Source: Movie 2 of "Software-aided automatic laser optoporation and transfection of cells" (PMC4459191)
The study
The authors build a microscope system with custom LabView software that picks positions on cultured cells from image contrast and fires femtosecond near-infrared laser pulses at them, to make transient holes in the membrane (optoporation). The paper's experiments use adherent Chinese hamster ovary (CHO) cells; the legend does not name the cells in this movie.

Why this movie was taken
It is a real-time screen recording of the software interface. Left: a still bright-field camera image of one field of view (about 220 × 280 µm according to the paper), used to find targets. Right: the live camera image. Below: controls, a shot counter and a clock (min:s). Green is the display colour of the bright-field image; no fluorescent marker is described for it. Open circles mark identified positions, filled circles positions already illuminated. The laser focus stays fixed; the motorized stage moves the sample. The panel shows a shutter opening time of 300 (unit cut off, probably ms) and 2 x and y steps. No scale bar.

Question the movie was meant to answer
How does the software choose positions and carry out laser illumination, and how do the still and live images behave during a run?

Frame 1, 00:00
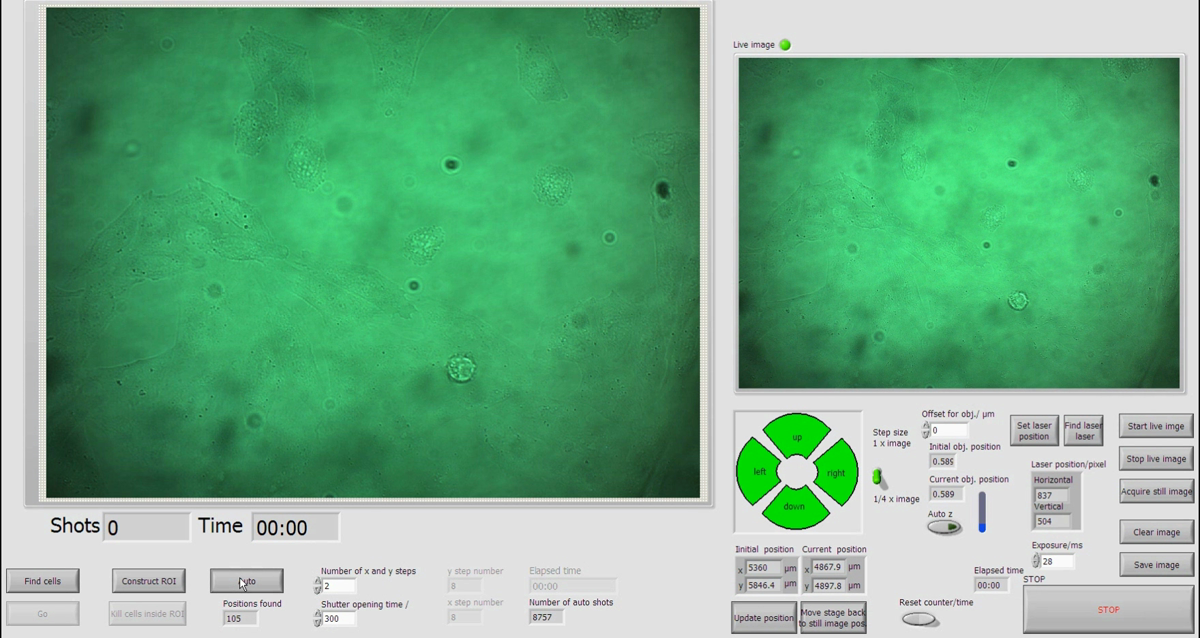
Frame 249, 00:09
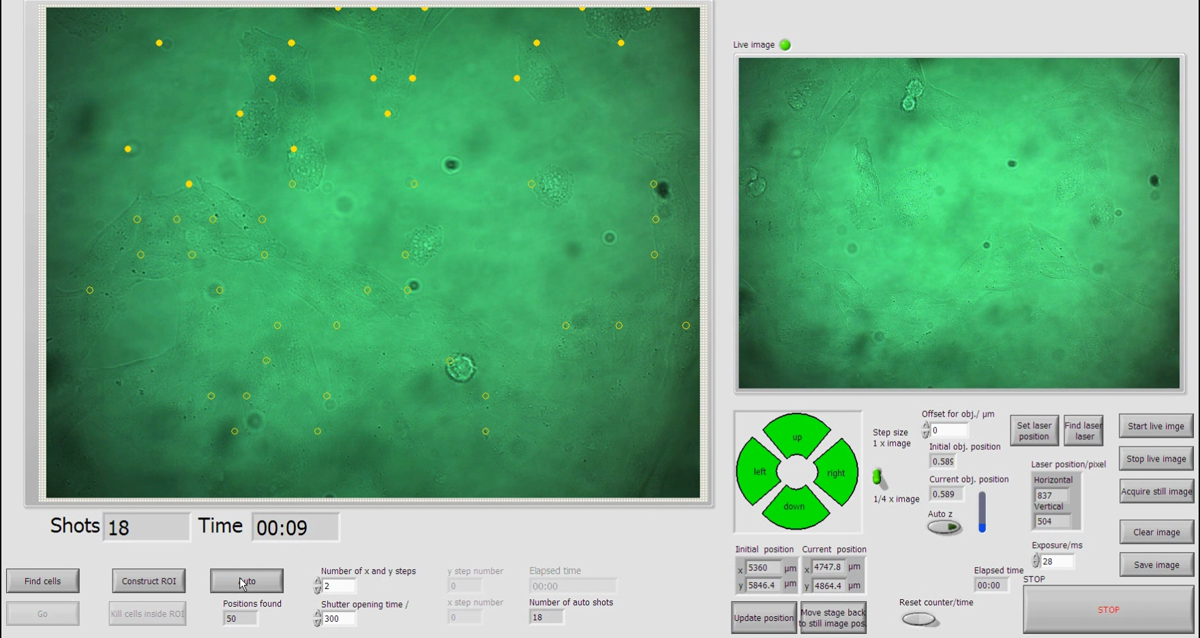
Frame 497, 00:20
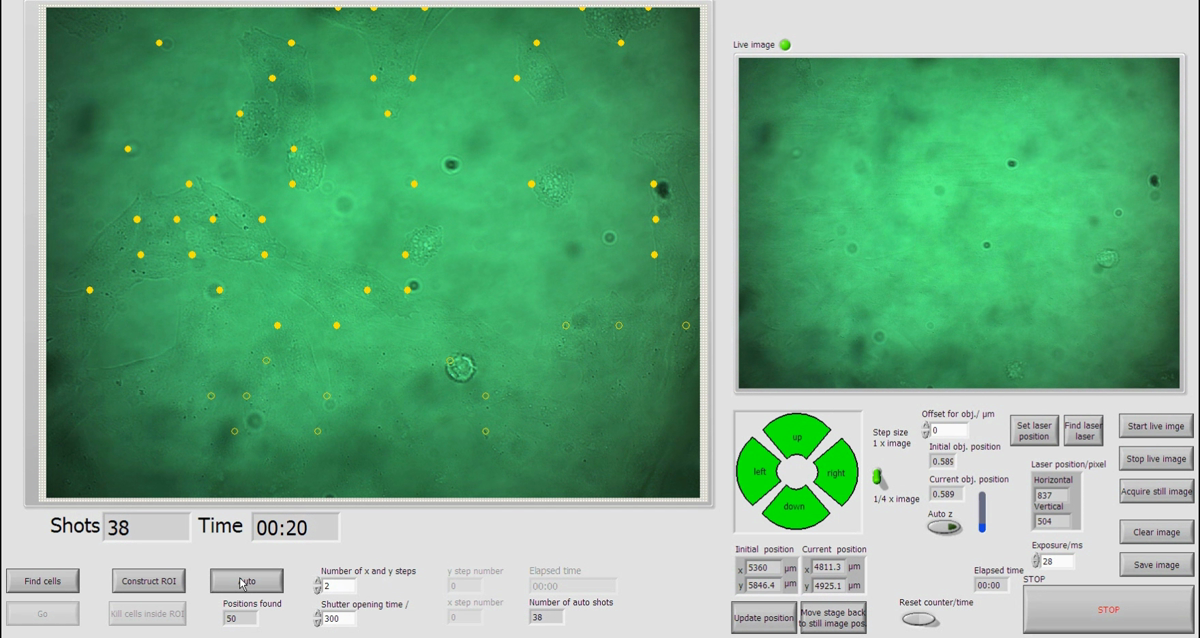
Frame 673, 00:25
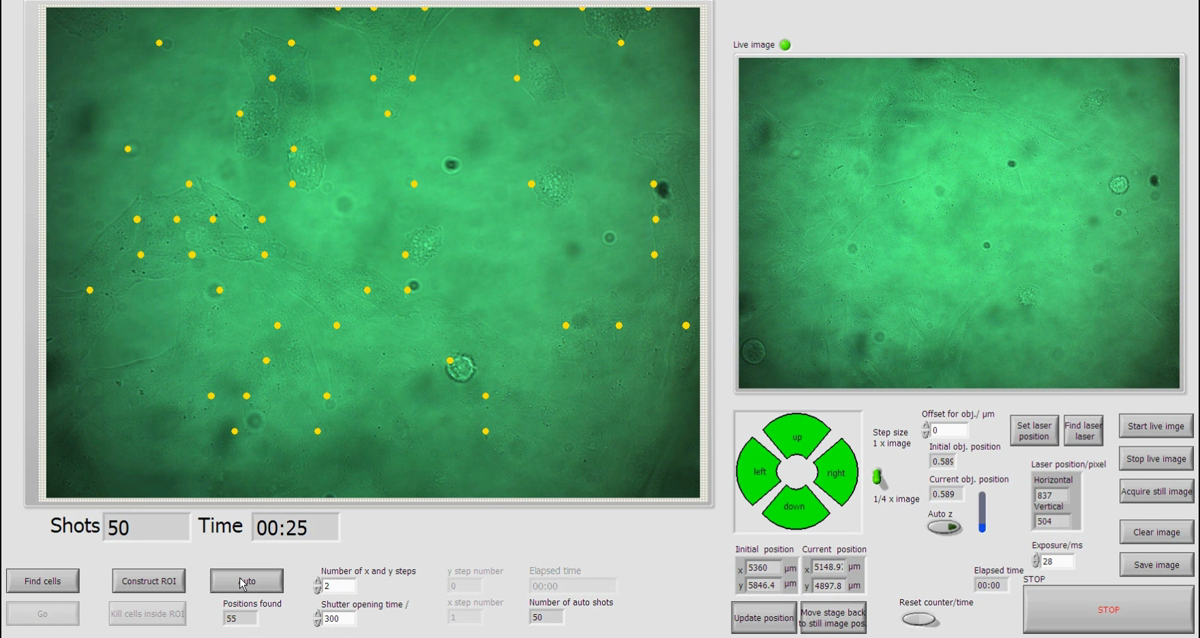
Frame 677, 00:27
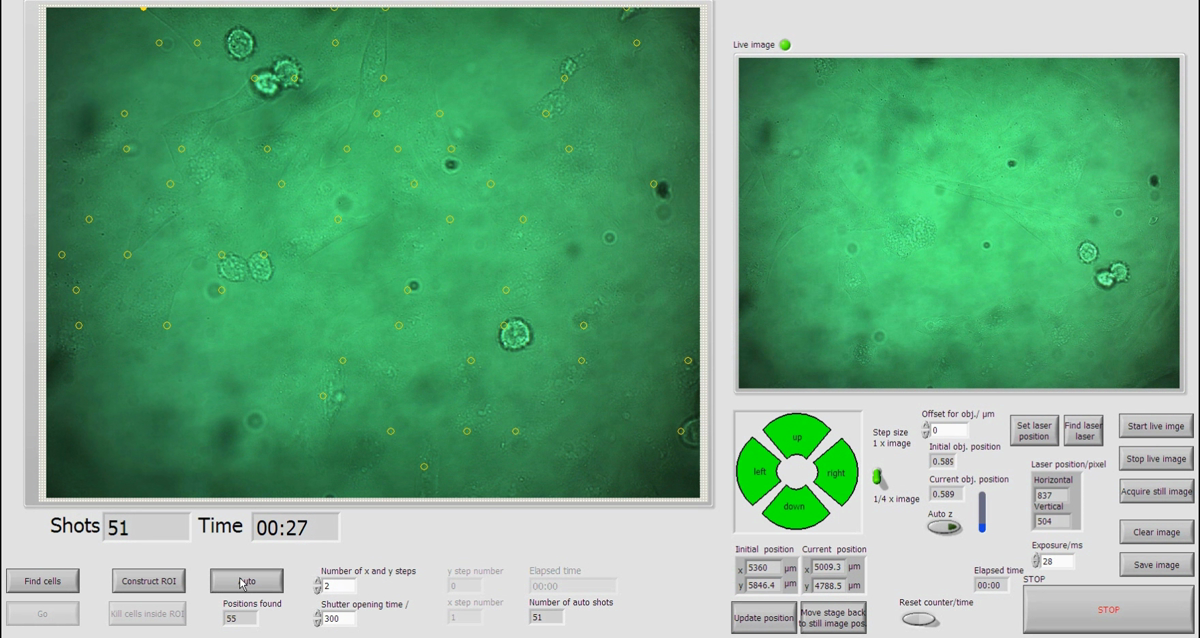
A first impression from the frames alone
Laser-made bubbles are absent in the first field but common in the next two at the same panel setting. The frames show no clear bubble at the 50 stops of the first field. Dark round bodies appear at the focus on roughly 15 of 55 stops in the second field and 14 of 44 in the third, with the displayed shutter time unchanged. From other work, bubble formation near threshold depends steeply on peak intensity and on where the focus lies. It is inferred that sample tilt, focus drift, laser power drift or a change in the medium pushed the system over a threshold between adjoining fields. If so, the effective dose differs between tiles of one automatic run, and so might poration and survival, without the software registering it.

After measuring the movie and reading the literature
Laser bubbles grow commoner across one dish
In one automatic laser run at fixed displayed settings, no bubble was seen at any of 50 targets in the first image field but one was seen at 35 of 99 targets in the next two, with bubbles commoner towards one side of the dish; a slightly tilted dish is the likeliest but untested cause.

Three tests the causal claim needs cannot be made here: focus height was not recorded, there is no second run, and nothing reports membrane opening or survival. A substitute, image sharpness across the dish, did not support a focus gradient once bubble stops were removed.

What is seen is clear. A tightly focused femtosecond beam can leave a small gas bubble at its focus. Dark round bodies, median 4 um, appear at one fixed point of the live view, the laser position. They occur at 0 of 50 targets in field 1, 17 of 55 in field 2 and 18 of 44 in field 3, and control spots rarely trigger the rule. At the loosest darkness threshold two field-1 windows pass, so faint bodies there are not excluded.

The laser was not simply off in field 1. A bluish spot, probably multiphoton emission (inference), marks the focus at 10 of 50 stops there, against 11 of 55 and 7 of 44 later. Registration shows the targets were brought to the focus. The emission controls are clean in field 1 only.

The first reader proposed a threshold crossed between fields. The pattern looks more like a gradient. From left to right over about 560 um, bubbles occur at 0/15, 0/21, 0/14, 5/28, 13/41 and 17/30 stops. The trend holds in field 2 (p = 0.003) and more weakly in field 3 (p = 0.035). Position fits better than time or a first-field step alone, but an additional step is not excluded. Left and right stops alternate in time, which argues against steady drift.

A tilted or uneven dish under an objective whose readout stays constant is the leading account, at about 0.5. The main rival is a left-right difference in cells. Contrast around stops does rise to the right, but it does not predict bubbles and does not remove the position effect. Field 3's left third has more bubbles (4/12) than field 2's (1/16), so position in x is not the whole story. The trend was found after looking and rests on 35 bubbles.

The authors state the principle: bubbles show the best height, that height changes with dish tilt, and z targeting is their main limitation. Their program sets z before the loop (Fig. 3), and Fig. 6 shows the bubble-free field of this run. They count no bubbles. What remains is a counted example of an acknowledged weakness, in one run at an exposure chosen for illustration. Whether dose or poration differed between fields cannot be told.

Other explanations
(a) Different targets: thicker, rounded or absorbing cells to the right; about 0.3. For: image contrast around stops rises with x (rho 0.39 among bubble-free stops) and field 2 has more rounded cells. Against: contrast does not predict bubbles (p = 0.58 and 0.31 in fields 2 and 3; AIC 138.7 v 98.8 for x on 129 stops; adding it leaves the x effect); local texture is similar in field 2 (p = 0.97) but borderline in field 3 (p = 0.05). Cell thickness and pigment not measured. (b) Power or focus drift with time; about 0.1, alone or as an added step: poor fit to within-field x and interleaving; focus emission is not weaker in field 1, a rough power gauge only. (c) Medium, gas or heating; about 0.06: no positive evidence. (d) Laser off or mis-aimed throughout field 1; <0.02; individual failed shots not excluded. (e) Dirt, cell rims or compression; <0.02.

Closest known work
Nearest: PMC4459191 itself (source, opened whole): same principle, bubbles report focus height and tilt changes it; it lacks any count by field or position. PMC3828288 (opened at passages): femtosecond injection of tobacco cells; success always preceded by a gas bubble, transient autofluorescence at the spot, axial focus matters; plant cells, no tiles. PMC9643501 (opened at passages): gas bubbles remaining near the focus after femtosecond breakdown, position random; different laser regime, no height map. Left as new: only the count, 0/50 v 17/55 and 18/44, and its left-right trend in one run.

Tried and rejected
Laser off or mis-aimed through field 1. Time as driver (within-field order p = 0.72, 0.82). y dependence. Texture or contrast as driver. Image sharpness and skew as a sign of defocus: raw trend, not upheld after removing bubble stops. Clustering of consecutive bubble stops (p = 0.06, 0.35). Movie 1 as a replicate. Corrected from my first draft: control spots for emission are clean only in field 1; with 129 located stops field 3's trend alone gave p = 0.08, with all 44 stops p = 0.035.

